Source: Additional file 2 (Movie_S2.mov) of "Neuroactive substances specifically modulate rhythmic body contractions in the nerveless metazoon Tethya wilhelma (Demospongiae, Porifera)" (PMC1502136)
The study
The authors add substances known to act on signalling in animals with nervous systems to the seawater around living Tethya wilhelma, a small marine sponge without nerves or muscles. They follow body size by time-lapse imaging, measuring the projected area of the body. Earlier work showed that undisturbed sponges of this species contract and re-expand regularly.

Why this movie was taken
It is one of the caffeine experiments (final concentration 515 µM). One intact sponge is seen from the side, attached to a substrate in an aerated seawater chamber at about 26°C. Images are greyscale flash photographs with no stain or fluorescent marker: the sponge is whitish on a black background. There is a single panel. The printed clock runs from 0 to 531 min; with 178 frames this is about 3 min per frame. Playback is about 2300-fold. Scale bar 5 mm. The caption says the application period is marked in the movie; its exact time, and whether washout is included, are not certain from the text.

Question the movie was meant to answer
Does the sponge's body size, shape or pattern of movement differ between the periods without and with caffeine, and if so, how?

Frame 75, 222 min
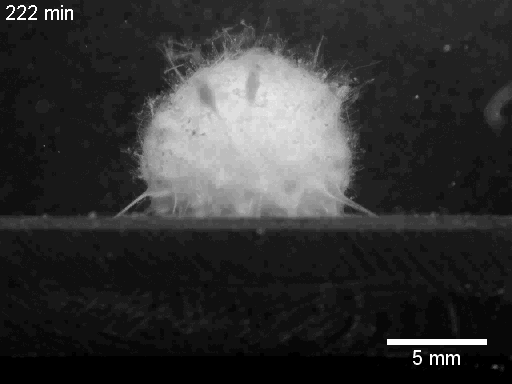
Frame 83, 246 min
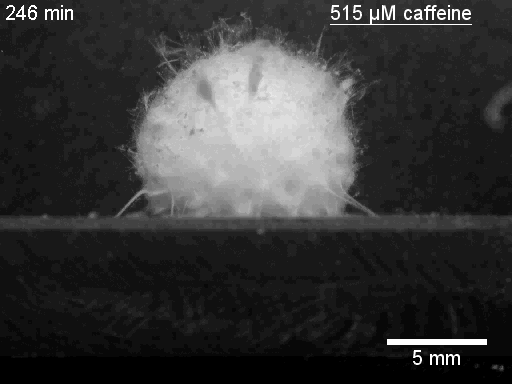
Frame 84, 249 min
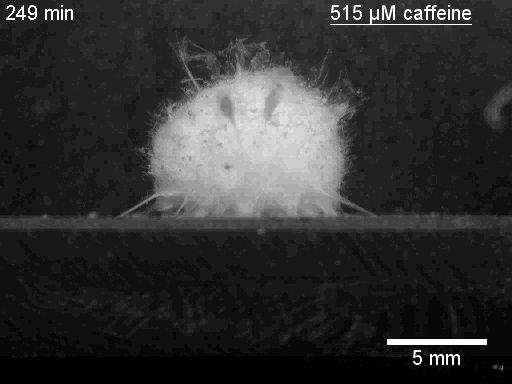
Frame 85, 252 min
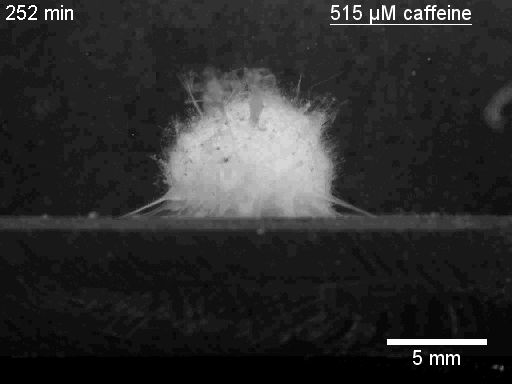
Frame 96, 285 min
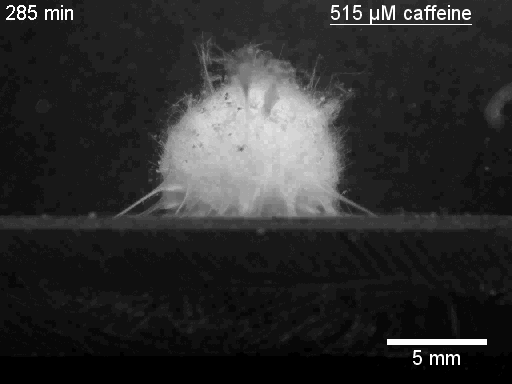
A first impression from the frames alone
Early, compressed contraction just after caffeine that keeps the sponge's usual regional order. The sponge is expanded at 246 min, strongly contracting at 249, and about 8 mm wide by 255. This is 9 to 15 min after the caffeine mark appears and about 70 min after the previous onset; the untreated onsets were about two hours apart. The same shoulder draws in first and the opposite flank catches up, as in the earlier contractions, but faster and without the slow flank creep seen at 171 to 177 min. Caffeine may therefore trigger and speed up the native sequence through calcium stores, cAMP or adenosine-like receptors, rather than make all contractile cells shorten at once. The sequence is visible; causation and target are inferred from one animal.

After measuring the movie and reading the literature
Caffeine makes sponge contract early, fast, more evenly
Within about six minutes of adding caffeine, this nerveless sponge contracted well before its next expected contraction, faster than before and with its regions more in step, rather than clearly replaying its usual regional sequence at higher speed.

What speaks against first. The regional part rests on one animal, 3 min frames and essentially one frame (249 min); two native contractions serve for comparison. In the published plots the fast first fall is clear in only two of four caffeine specimens. Finer frames, sham movies and blockers were not available.

This sponge contracts and re-expands by itself. Two contractions begin at about 50 and 174 min. Caffeine is marked from 240 min. The animal is nearly fully expanded at 246 min, has lost a quarter of its outline by 249 and is smallest at 255. Onset comes 73 min after the previous one, instead of 124. The depth is the usual one, but the 10-90% fall takes 5.2 min, against 10.4 and 8.2. The first reader was right about early onset, speed and the absent creep.

That the usual regional order was kept is not shown. At half contraction, regions differed more in both native contractions (SD 0.15-0.33) than after caffeine (0.08-0.14), in nine of nine settings; interquartile ranges agree. A sequence merely played faster would keep the same spread. Nor is there one native order: the two native contractions correlate only 0.31-0.40, with the left base last in one and among the first in the other. Against this, a residual order after caffeine does resemble the first native contraction (0.61-0.76, p=0.03), so a weakened form of it may persist.

The other caffeine movie agrees: 4.8 min against 17.2 and 16.3, and spread 0.04-0.05 against 0.07-0.11. These two are the fastest of 47 contractions measured in six movies. But some native contractions in other animals are about as uniform as the one here. Nicotine and adrenaline brought no prompt contraction, and the paper reports negative seawater injections, so caffeine as trigger is well supported.

The paper already reports that caffeine induces contraction, usually after minutes, and proposes an adenosine receptor. Fig. 3b and 3c plot the steep fall. Speed and regional uniformity of that contraction are not discussed in the passages read, though near-simultaneous contraction is described for glycine. Internal calcium release contracts a freshwater sponge; whether that, cAMP or adenosine receptors act here is untested.

Verdict: a real event whose core is in the paper. What is left is small: in two of two caffeine movies the first contraction was faster and more even than that animal's own, which speaks against a plain speeded-up replay.

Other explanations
1. Native sequence kept and only compressed (first reader). For: residual rank correlation with native 1, and the shortened creep. Against: native order not repeatable, spread falls in 2 of 2 caffeine movies. About 25%.
2. Injection disturbance (particles visible at 240 min). Against: reported seawater controls, nicotine and adrenaline movies. About 4%.
3. A spontaneous contraction that happened to be early. Against: 73 v 124 min; all 4 specimens contract after addition. In S3 the addition fell near the next expected contraction (55 min after the last onset, native interval 69), so S3 tests speed better than timing. About 1%.
4. Sampling, clock or display artefact. Against: printed clock steps 3 min, Fig. 3b in hours shows the same steep fall, dimming only starts at 288 min; S3 surface moves only 1-3 rows. About 3%.
5. All contractile cells acting strictly at once, a sub-case of the best explanation. Spread remains above noise, mildly against; cannot be excluded at 3 min. About 15%.
6. Target: ryanodine-sensitive stores, phosphodiesterase/cAMP or adenosine receptors. Nothing in the movies separates these.

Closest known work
PMC1502136 (source, opened) is nearest. Same: caffeine-triggered contraction, the area curve, the delay; native contractions as waves; near-simultaneous contraction for glycine. Left as new: measured speed and lower regional spread of the first caffeine contraction.
PMC9287330 (opened, passages): in Ephydatia muelleri thapsigargin or ionomycin causes contraction through internal calcium and MLCK; different species and drugs; no caffeine passage found.
PMC11883242 (opened, passages): ATP and glutamate coordinate contractions in E. muelleri; no caffeine passage found.
PMC3890488 (opened, passages): oscular cilia needed for the sneeze; no caffeine passage found.
Not read: Ellwanger et al. 2007 (GABA and glutamate contraction kinetics in T. wilhelma), cited by the source, not found in the open search; it may contain comparable induced speeds.

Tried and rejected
A first area trace clipped the sponge top and a first radial profile was centred inside the substrate slab; both redone. Sector half-times (spread 5.7, 2.8, 1.3 min) not relied on, since caffeine crosses half contraction within one 3 min gap; spread at matched contraction used instead. SD in native 1 is inflated by one outlying sector near the left base, so interquartile range was added; the ranking of caffeine as lowest stays. Across-movie spread is affected by body extensions, so it is compared only within an animal. It does not fall for every drug: cAMP 0.234 against 0.09-0.13 native; glycine 0.105 against 0.160. Digitising Fig. 3 was not possible, as no figure file was found in the sandbox. Searches for caffeine or ryanodine in sponges found only the source paper.

